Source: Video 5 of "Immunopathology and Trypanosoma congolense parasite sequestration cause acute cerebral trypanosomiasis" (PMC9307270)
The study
The authors infect C57BL/6J mice with T. congolense, a parasite that lives in blood vessels, and use intravital microscopy to ask where parasites are, whether they flow or stay at the vessel wall, and how this relates to disease.

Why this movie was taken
It is an example of live imaging under unblocked, fast blood flow, in a non-perfused mouse at day 6 after infection with strain 1/148. The caption says brain microvasculature; the tissue cannot be confirmed from the frames alone. Yellow is 70 kDa FITC-Dextran, injected to fill the intravascular space; parasite bodies and red blood cells are seen by contrast against it. Cyan is Hoechst (DNA), which labels host nuclei and the parasite nucleus and kinetoplast. Single panel, spinning disc microscope. The printed clock runs 00:00 to 00:29, presumably min:s; no scale bar is shown.

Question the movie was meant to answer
Where are parasites in a vessel with fast flow, and how, if at all, do they move relative to the wall and the blood?

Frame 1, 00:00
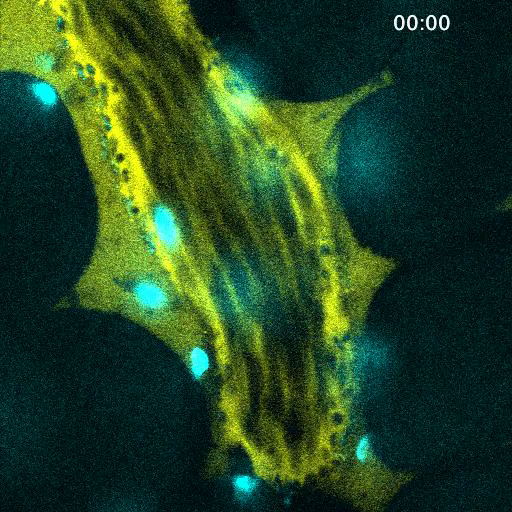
This venule-sized vessel is carrying blood fast, and small dye-excluding bodies line its wall; some may be *T. congolense*. Red cells exclude the dextran and move far enough during one exposure to smear into dark streaks along the lumen. Between them and the endothelium lies a brighter, red-cell-poor plasma layer, as expected when flowing red cells concentrate toward the axis.

*T. congolense* lives within vessels, and other work shows it can attach to endothelium by its flagellum (PMC11865532). Attachment would resist the drag that carries free cells away; the movie tests whether parasites hold on, crawl or flow past.

Along both walls, the small dye-excluding profiles keep crisp edges, some with faint Hoechst signal, so they are moving much more slowly than the red cells. Their size and wall position fit parasite bodies cut at various angles, but round endothelial or perivascular structures that exclude dye would look the same. One frame cannot show attachment or flow direction.

The large Hoechst-stained nuclei belong to host cells: the elongated one along the wall is probably endothelial or perivascular. Dextran also fills spaces outside the vessel, suggesting leakage, though without an uninfected control it cannot be blamed on infection. The large rounded dark profiles bordering these spaces resemble adipocytes, leaving the stated brain location uncertain.

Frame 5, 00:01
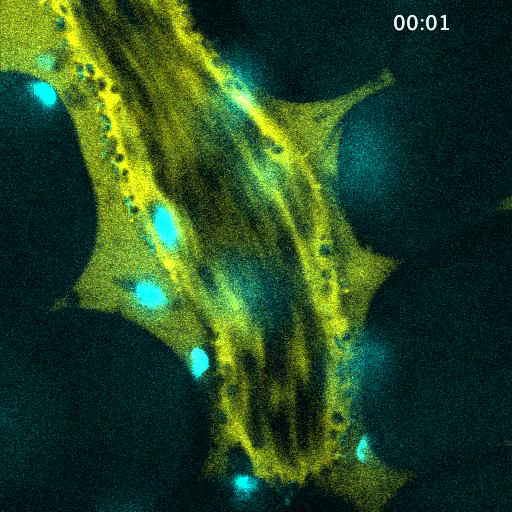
Red cells continue to rush down the axis while many of the small wall-side bodies hold their place. The red-cell streaks have completely rearranged within about a second, yet along the wall bearing the elongated nucleus the dye-excluding profiles keep almost the same spacing and order. Something is resisting drag there. Flagellar attachment of *T. congolense* would do so, but fixed endothelial structures would also stay put, so persistence alone does not identify them.

The opposite wall is less constant: a pair of profiles has given way to one sharper profile, and another has become visible beside one that stayed. Anchored parasites whose free bodies swing through the optical section could do this, as could new arrivals or a slight focus shift.

Plasma now bulges around the elongated nucleus and the red-cell stream bends past it, so that cell probably protrudes into the lumen. This favours an endothelial cell or adherent leukocyte over a perivascular cell.

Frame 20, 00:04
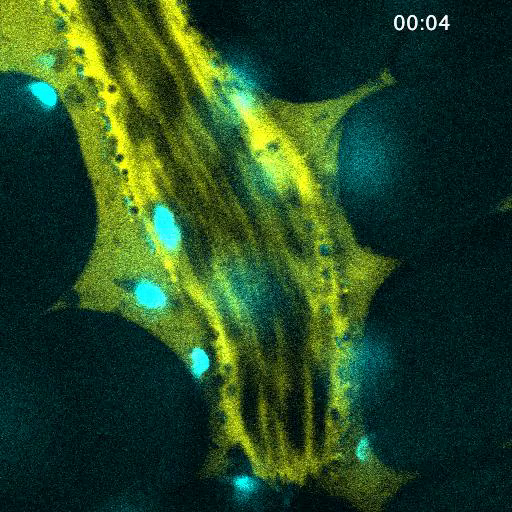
Several wall-side bodies keep their position for another three seconds while red cells stream past, so whatever holds them withstands sustained drag. Along the wall bearing the elongated nucleus, the main profiles stay in register, and one further upstream or downstream along that wall becomes distinct by 00:02 and then holds its place. Flagellar anchorage of *T. congolense* could explain this, but no flagella are resolved. None of the bodies I can follow crawls steadily along the endothelium.

On the opposite wall, red cells move away at 00:04 and plasma fills a much wider layer. One persistent profile is now surrounded by bright plasma, placing it on the luminal side and favouring an attached parasite over a structure within the wall. Its small change of shape could be a body pivoting, or a focus shift.

The plasma bulge beside the elongated nucleus has flattened and red cells run nearly straight past, so my earlier inference that this cell protrudes is weakened: shifting red-cell packing probably contributed.

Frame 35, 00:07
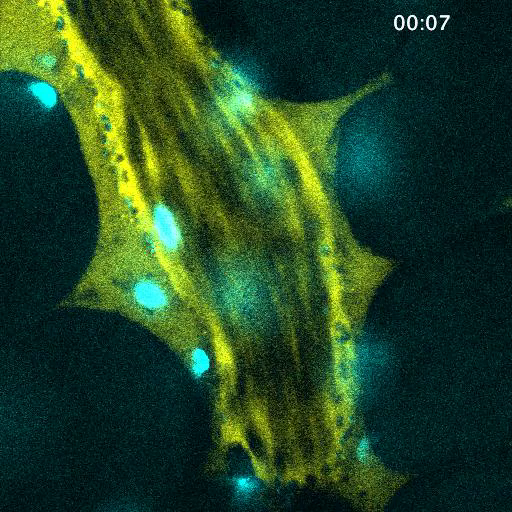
Several wall-side bodies still resist the drag of the blood, but others vanish from view, and probably few of those losses are real detachments. Along the wall upstream or downstream of the elongated nucleus, the main row keeps its spacing through 00:06. By 00:07 some crisp profiles there have faded, while neighbouring Hoechst-tinted ones remain. Outlines of the extravascular spaces and a nucleus outside the vessel change at the same time, so a focus shift probably explains much of this. No body is seen travelling downstream.

On the opposite wall, red cells refill the widened plasma layer by 00:05, and the plasma-surrounded profile I took as attached disappears. It may have been swept off, swung out of the section or been masked, so it is weaker evidence for attachment than I suggested. A second profile farther along keeps its position, though fainter.

Elongated dark shapes edged by plasma beside the first wall at 00:06 and 00:07 are probably slower near-wall red cells, though a parasite is possible.

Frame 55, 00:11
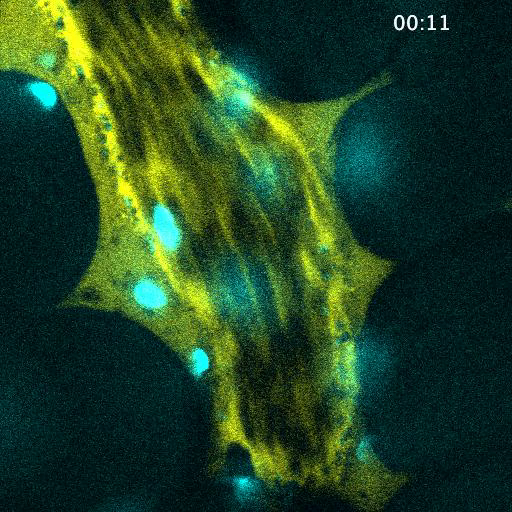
The blood stream keeps reshaping while a row of wall-side bodies stays put, now for about 11 seconds. Along the wall with the elongated nucleus, red cells squeeze the plasma layer thinner by 00:09. Several profiles at its tissue-side edge keep their spacing, while the one lying deeper in the plasma, distinct from 00:02, becomes hard to make out. Many profiles along that wall have been less crisp since 00:07, so it is probably out of focus or masked, though detachment is possible. Drag is weakest at the wall, where flagellar anchorage could hold *T. congolense*, but that position also suits structures inside the endothelium. None of the bodies I can follow crawls or drifts.

On the opposite wall, plasma thins, widens and thins again within seconds, so passing red-cell packing sets its width. The body there that has excluded dye since 00:00 keeps its place, and its Hoechst signal has roughly doubled as the focus shifted. DNA inside it would fit a parasite, but a host structure lying over or beside DNA could look the same.

The hazy Hoechst patches over the lumen also stay put as blood passes, so they are probably wall-cell nuclei above or below focus rather than circulating leukocytes.

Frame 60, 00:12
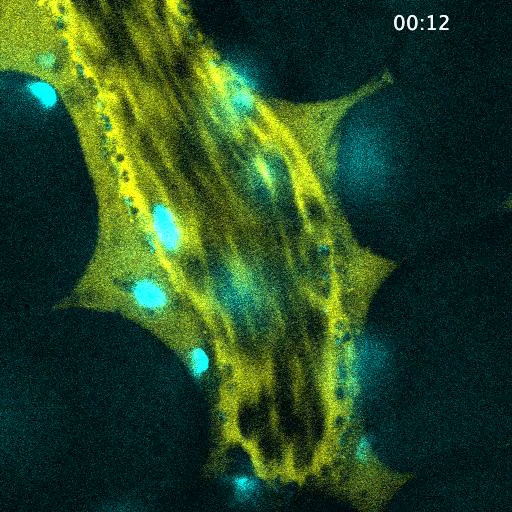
The wall-side bodies again stay put against the flow, and several return to view, so earlier disappearances need not have been detachments. Along the wall upstream or downstream of the elongated nucleus, small round dye-excluding profiles reappear in a wider plasma layer. Red cells moving off the wall probably unmasked some. A slight focus shift probably contributed, since the fine tip of an extravascular space sharpens too. New arrivals are possible, but none is seen travelling in.

On the opposite wall, the Hoechst-tinted body keeps its place, and farther along a regularly spaced row of small profiles becomes clear. The row spans about two lengths of the elongated nucleus, which is probably too long for one undulating *T. congolense*, a trypanosome usually under 12 µm long in one smear study (PMC3671449). Separate attached parasites or repeating endothelial structures fit better.

A larger dark cell without Hoechst now sits in the plasma near this wall, probably a red cell. It and the red cells at the vessel's far end smear less than those on the axis, consistent with locally slower flow.

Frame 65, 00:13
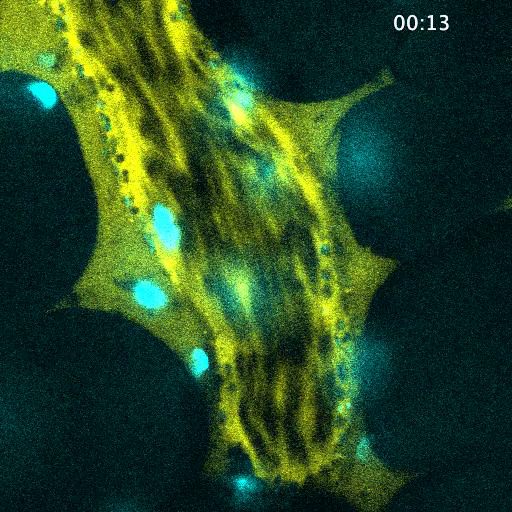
Red cells have moved on while most wall-side bodies hold position, so the contrast between free and retained cells persists. The larger dark cell near the wall opposite the elongated nucleus is gone, consistent with a red cell carried away. Red cells at the vessel's far end smear into streaks again, so any slowing I inferred there was brief.

Along the wall with the elongated nucleus, plasma widens into the lumen, yet the round dye-excluding profiles stay at its tissue-side edge with the same spacing. They are therefore not suspended in the shifting plasma: they are either attached *T. congolense* or part of the endothelium.

On the opposite wall, plasma now outlines the Hoechst-tinted body and neighbouring profiles, probably unmasked as red cells moved off. Farther along that row, two small, sharp Hoechst-positive spots appear side by side where none showed before. They could be the nucleus and kinetoplast of a parasite arriving or turning into focus, but passing DNA-containing particles are possible. No crawling is visible.

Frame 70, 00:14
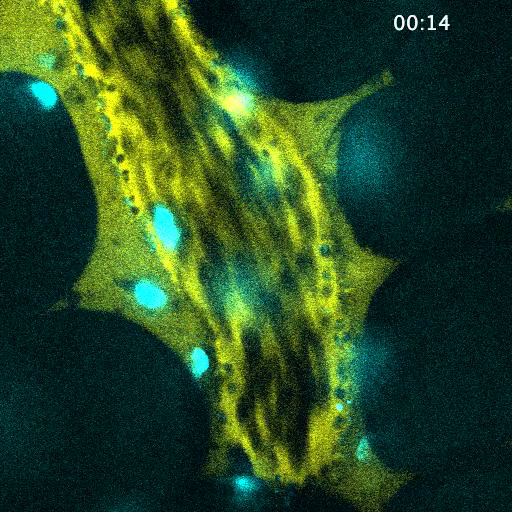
The paired Hoechst-positive spots near the vessel's far end are held at the wall, which weakens my earlier alternative of passing DNA-containing particles. Red cells rearrange beside them and plasma widens into the lumen there, yet the pair moves by less than half a spot-width in a second. One spot is now clearly larger and brighter than the other. A *T. congolense* nucleus and the smaller kinetoplast would give such a pair, and turning of an anchored body or a focus change could have made the difference plainer. No single body outline joins them, so two parasites or stuck DNA debris remain possible.

Along the wall with the elongated nucleus, red-cell streaks thin the plasma layer again, but the round dye-excluding profiles keep their spacing and none crawls.

Nearer the elongated nucleus's level, on the opposite side, a small, crisp dark body appears within the luminal plasma. It lies about one profile-width from where a plasma-surrounded profile sat until 00:04, so it may be the same held body coming back into view. An arriving parasite or a slow red cell is also possible.

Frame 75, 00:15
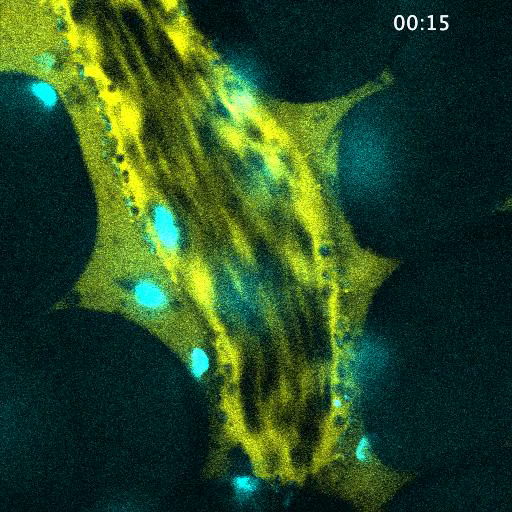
The paired Hoechst-positive spots at the far end of the vessel now behave like parts of one wall-held cell. The larger and the tiny spot shift together by about their own width, keeping nearly the same separation and orientation, while a dye-excluding profile beside them hardly moves. This strengthens the reading of a *T. congolense* nucleus and kinetoplast, and weakens two unrelated particles. A tethered body rocking in the flow is likely, though one small step cannot distinguish rocking from crawling.

On the same wall, red cells press the plasma into a thin line. The Hoechst-tinted body holds its place, but part of the regularly spaced row fades, probably through masking or turning out of the section. The crisp body that appeared in the luminal plasma is no longer identifiable, so it gives no evidence of attachment.

Along the wall with the elongated nucleus, plasma widens again and the round profiles stay put, so the near-wall plasma continues to change independently of them.

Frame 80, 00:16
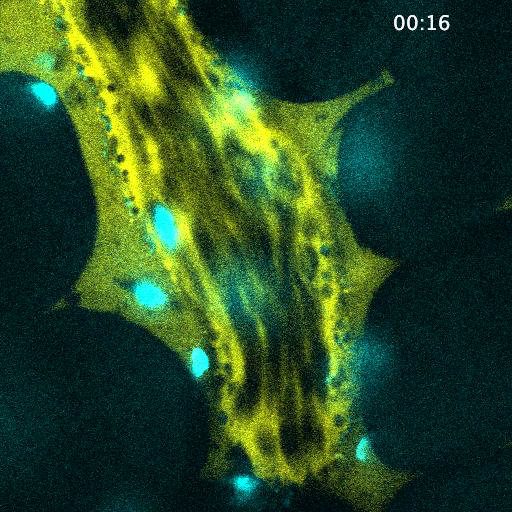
The wall-side cell with the paired Hoechst-positive spots has probably started to travel. The pair is gone from its place at the far end of the vessel, and two fainter spots now lie about half a length of the elongated nucleus farther along the same wall, at the luminal edge. They keep nearly the same separation and orientation, as the nucleus and kinetoplast of one moving *T. congolense* would. The dye-excluding profile beside the old position stays sharp and in place, so a general focus shift does not explain the change. My reading of a tethered, rocking body is therefore weaker. The step is tiny compared with red cells, which rearrange completely in this time. Crawling, dragging along the wall, or a second parasite entering focus could all explain it.

Nearer the elongated nucleus's level on that wall, plasma outlines several profiles beside the persistent Hoechst-tinted body, probably unmasked as red cells moved.

On the opposite wall, the round profiles keep their spacing. Plasma again bulges on the luminal side of the elongated nucleus; its recurrence there modestly revives the idea that this cell protrudes and deflects red cells.

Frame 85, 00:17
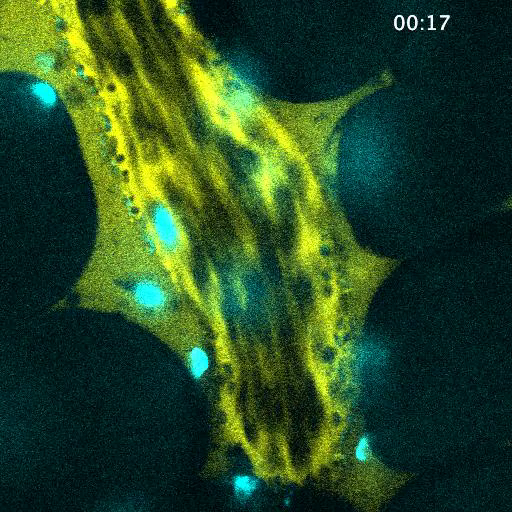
The retained and flowing populations stay distinct: red-cell streaks rearrange across the lumen while most wall-side bodies keep their places for another second. Along the wall with the elongated nucleus, the round dye-excluding profiles hold their spacing even as plasma brightens and streaks shift beside them. Plasma on that nucleus's luminal side thins again, so red-cell packing clearly contributes to the bulge, whether or not the cell protrudes.

On the opposite wall, the Hoechst-tinted body remains in place. The faint Hoechst pair of 00:16 is no longer distinct, but a larger, crisp dark body now lies at the luminal edge of the plasma, about half a nucleus length beyond it in the direction the pair had been moving. This is where the travelling cell would be at its last pace, so it is probably that *T. congolense* body with its nucleus out of the section. With no Hoechst signal to identify it, a slow red cell or an unmasked body remains possible.

The profile that persisted near the pair's first position is still there, though fainter.

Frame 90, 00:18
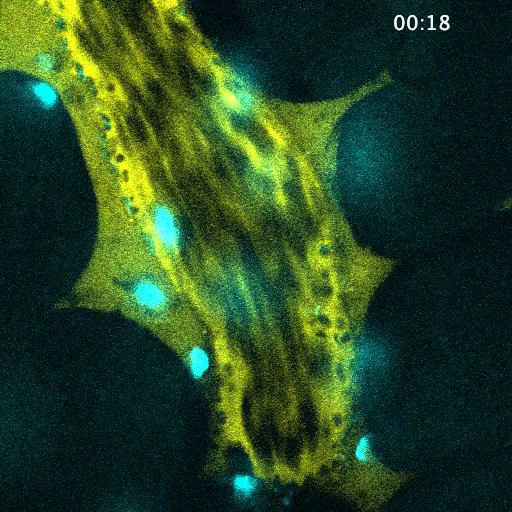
The travelling cell on the wall opposite the elongated nucleus has probably advanced again, by nearly one nucleus length. The large dark body of 00:17 is gone, and two dye-excluding profiles with a tiny Hoechst-positive spot lie ahead of its position, nearer the persistent Hoechst-tinted body. A curved *T. congolense* cut twice, with its nucleus or kinetoplast only partly in focus, would look like this; a different parasite unmasked here is possible.

Plasma now spreads along the luminal side and both ends of the persistent Hoechst-tinted body, which stays in place. Its tissue-facing side is no brighter than the dextran outside the vessel, so the body may lie in the wall or be pressed against it. The next two profiles toward the vessel's far end are better evidence for retained bodies in the lumen: a line of plasma clearly brighter than the extravascular dextran borders their tissue-facing side as well, and they hold their places. Attached parasites would fit, though endothelial protrusions could too.

Along the other wall, the round profiles keep their spacing, though some fade. Red cells now run close against the elongated nucleus, so the plasma bulge there remains weak evidence of protrusion.

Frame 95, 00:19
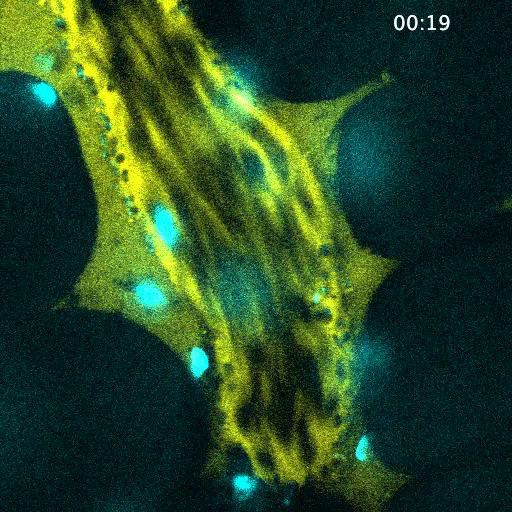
The travelling cell at the wall opposite the elongated nucleus shows both DNA spots again. A bright Hoechst-positive spot with a smaller one ahead of it replaces the tiny spot of 00:18, about a quarter of a nucleus length nearer the persistent Hoechst-tinted body. Their separation matches the pair seen from 00:14 to 00:16, so one *T. congolense* that has covered about two and a half nucleus lengths since 00:13 is the simplest reading. The dye-excluding profiles beside them change from two round ones to one broader one, as a writhing body would produce. No Hoechst spot linked the positions at 00:17, so a second parasite entering focus is possible.

The persistent body stays in place as red cells displace some of the plasma on its luminal side. It withstands changing surroundings, as an attached parasite or a structure in the wall would.

Along the other wall, the round profiles keep their spacing. Elongated dark cells outlined by plasma on the opposite side, nearer the vessel's other end, are probably slower near-wall red cells.

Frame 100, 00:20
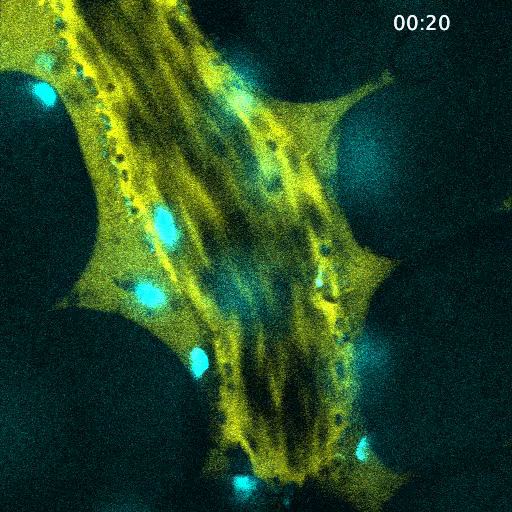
The travelling cell at the wall opposite the elongated nucleus advances again, by about a third of a nucleus length. Its bright Hoechst-positive spot shifts toward the persistent Hoechst-tinted body by two to three times its own width, in the direction the pair has followed since 00:15, and carries a fainter extension pointing the same way. The broad profile beside it gives way to a thin, curved dark line, as a slender *T. congolense* body turning would produce. This persistent direction favours travel along the wall over bending about one anchor. The flow direction is unknown, so I cannot say whether it moves with or against the blood. The persistent body stays put.

The elongated dark cells near the vessel's other end are gone, consistent with red cells carried away. Two small crisp profiles appear there. One lies where the plasma-surrounded profile sat from 00:02 to 00:04, so it is probably the same held body unmasked; the other could be unmasked or newly arrived. Along the first wall, the round profiles keep their spacing, and another is again visible on the luminal side.

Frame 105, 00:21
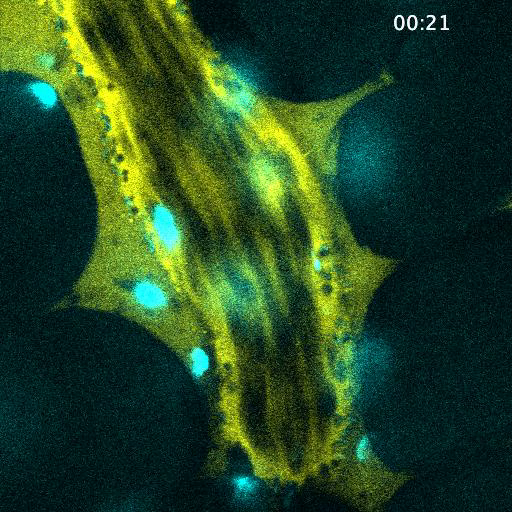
The travelling cell at the wall opposite the elongated nucleus keeps the same direction, which strengthens the case for *T. congolense* moving along the endothelium. Its bright Hoechst-positive spot advances more than a third of a nucleus length and now lies just luminal to the persistent Hoechst-tinted body. The thin curved dark line behind it gives way to two round dye-excluding profiles, both where profiles had been seen before, so these are probably fixed bodies uncovered rather than parts of the moving cell. Its steps are small while the red cells rearrange beyond tracking, so it is not free in the stream.

The fainter, smaller spot, probably the kinetoplast near the rear of the cell, again points forward. In *T. brucei* the flagellum leads during ordinary forward swimming (PMC3499580), so this cell may be swimming backward or being drawn along by blood with its flagellum trailing. The persistent body stays put.

Nearer the vessel's other end on this wall, the two crisp profiles seen at 00:20 are gone and plasma now fills the layer. Along the first wall, the round profiles keep their spacing, while the added luminal one is faint.

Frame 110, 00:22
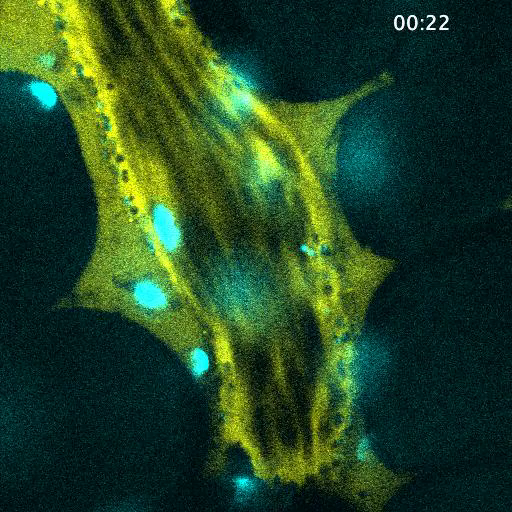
The travelling cell at the wall opposite the elongated nucleus moves inward as well as onward, and now lies at the edge of the red-cell stream. Its Hoechst signal shifts nearly half a nucleus length and resolves into two adjoining spots, the inner one brighter, as expected if the nucleus and kinetoplast of *T. congolense* turn into the same plane. Since 00:13 it has covered more than three nucleus lengths in one direction, so flexing about a single fixed anchor is now unlikely. It may be lifting its body while a trailing or shifting contact holds it, or be slowed by a wall above or below the section; an early stage of detachment is possible. Both spots stay crisp beside smeared red cells, so it has not joined the stream.

Of the two round profiles behind it, one fades and the other stays in place. The persistent Hoechst-tinted body does not move.

Along the first wall, red cells thin the plasma beside the elongated nucleus, while the round profiles keep their spacing.

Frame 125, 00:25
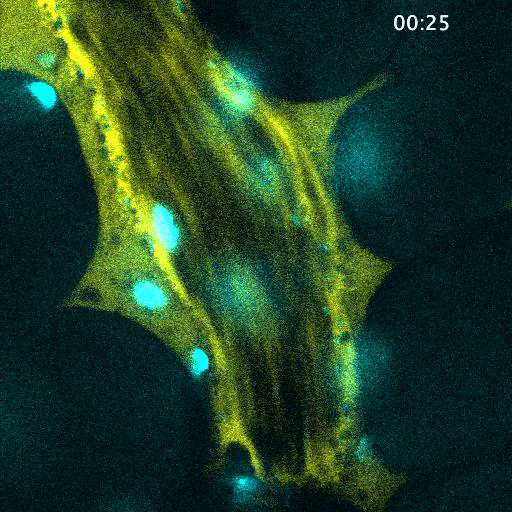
The cell with the paired Hoechst-positive spots keeps advancing past the persistent Hoechst-tinted body. The spots shift the same way along this wall at 00:23, 00:24 and 00:25, about four spot-widths in all and more slowly than before, and small dye-excluding profiles move with them at first. Since 00:19 the signal has covered more than seven times the separation of its two spots. In slender *T. congolense* on smears, the whole body is about two and a half times the nucleus-to-kinetoplast distance (PMC3671449), so this is probably nearly three body lengths, too far for one fixed tether. Crawling fits, perhaps with the flagellum repeatedly gripping the endothelium and the body in the plasma. Slow dragging or rolling by the blood is equally possible because flow direction is unknown. The cell has not joined the fast stream.

The persistent body stays behind, so the two are probably separate cells or structures.

Along the first wall, the round profiles keep their spacing through 00:24. Many then blur by 00:25 as extravascular outlines change too, so a focus shift probably explains that, and partly the dimming spots, rather than detachment.

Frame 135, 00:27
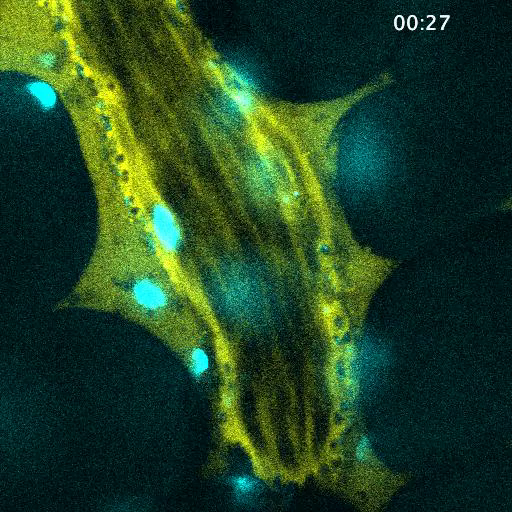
The cell carrying the paired Hoechst-positive spots keeps advancing without joining the fast stream, but unevenly. The pair moves about three spot-widths by 00:26 and only about one more by 00:27. The spots turn relative to the wall and change in sharpness, yet their separation stays nearly constant, as expected for a nucleus and kinetoplast fixed within one *T. congolense*. The smaller spot again leads. A body twisting while partly held would do this, with crawling, intermittent dragging and flagellar regripping all possible.

The pair is now clearly luminal to this side's wall, with a dark streak, probably red cells, passing between. My placing it along that wall is therefore too simple: it is either lifted into the lumen or attached to the curved wall above or below focus, near the hazy nucleus it now borders.

The persistent Hoechst-tinted body stays behind. Farther along, a fixed Hoechst spot brightens and plasma rings nearby profiles, probably through focus and unmasking.

Along the first wall, the round profiles sharpen in their old positions, confirming that their blurring at 00:25 was not detachment.

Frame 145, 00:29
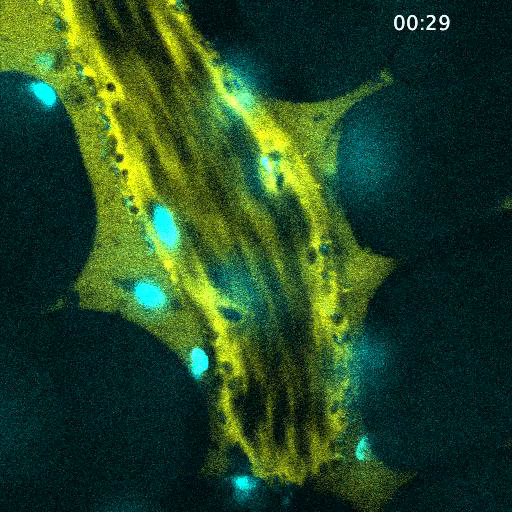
The cell with the paired Hoechst-positive spots keeps advancing outside the fast stream, about three spot-widths in each of the last two seconds. At 00:29 bright plasma surrounds two crisp dye-excluding profiles beside the spots, as a looped *T. congolense* body crossing the section twice would produce. One of them, however, lies within a profile-width of the held profile seen at 00:02 to 00:04 and again at 00:20, so it may be that body unmasked. Either way, the moving cell's attachment point is never seen.

On the first wall, a dark profile appears in the plasma at 00:28, with a compact Hoechst spot more than half a nucleus length away. By 00:29 both are gone and a dark oval body lies in plasma closer to the elongated nucleus. It has no distinct Hoechst spot of its own, only haze from the neighbouring out-of-focus nucleus. These could be one second parasite moving in the same axial direction as the first, but a slow near-wall red cell is as plausible.

The persistent Hoechst-tinted body and the round profiles hold their places to the end. The movie therefore shows retained wall-side bodies and one slow mover beside fast blood, but does not establish what drives the movement or that every fixed profile is a parasite.

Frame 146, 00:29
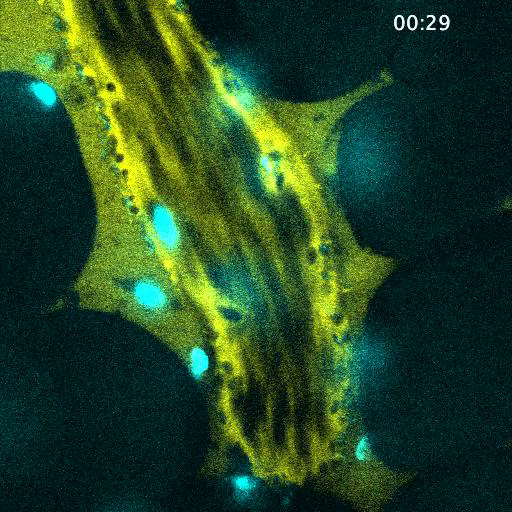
The vessel shows no new activity here. Even the fast red-cell streaks are unchanged at the same clock reading, so this is almost certainly a repeated image rather than blood that has stopped. The stillness of the wall-side bodies and of the cell with paired Hoechst-positive spots therefore adds no evidence of attachment, and it does not show that the moving cell has halted.

The best-supported result remains one probable *T. congolense* moving slowly outside the fast stream, beside bodies that hold their places at the wall.

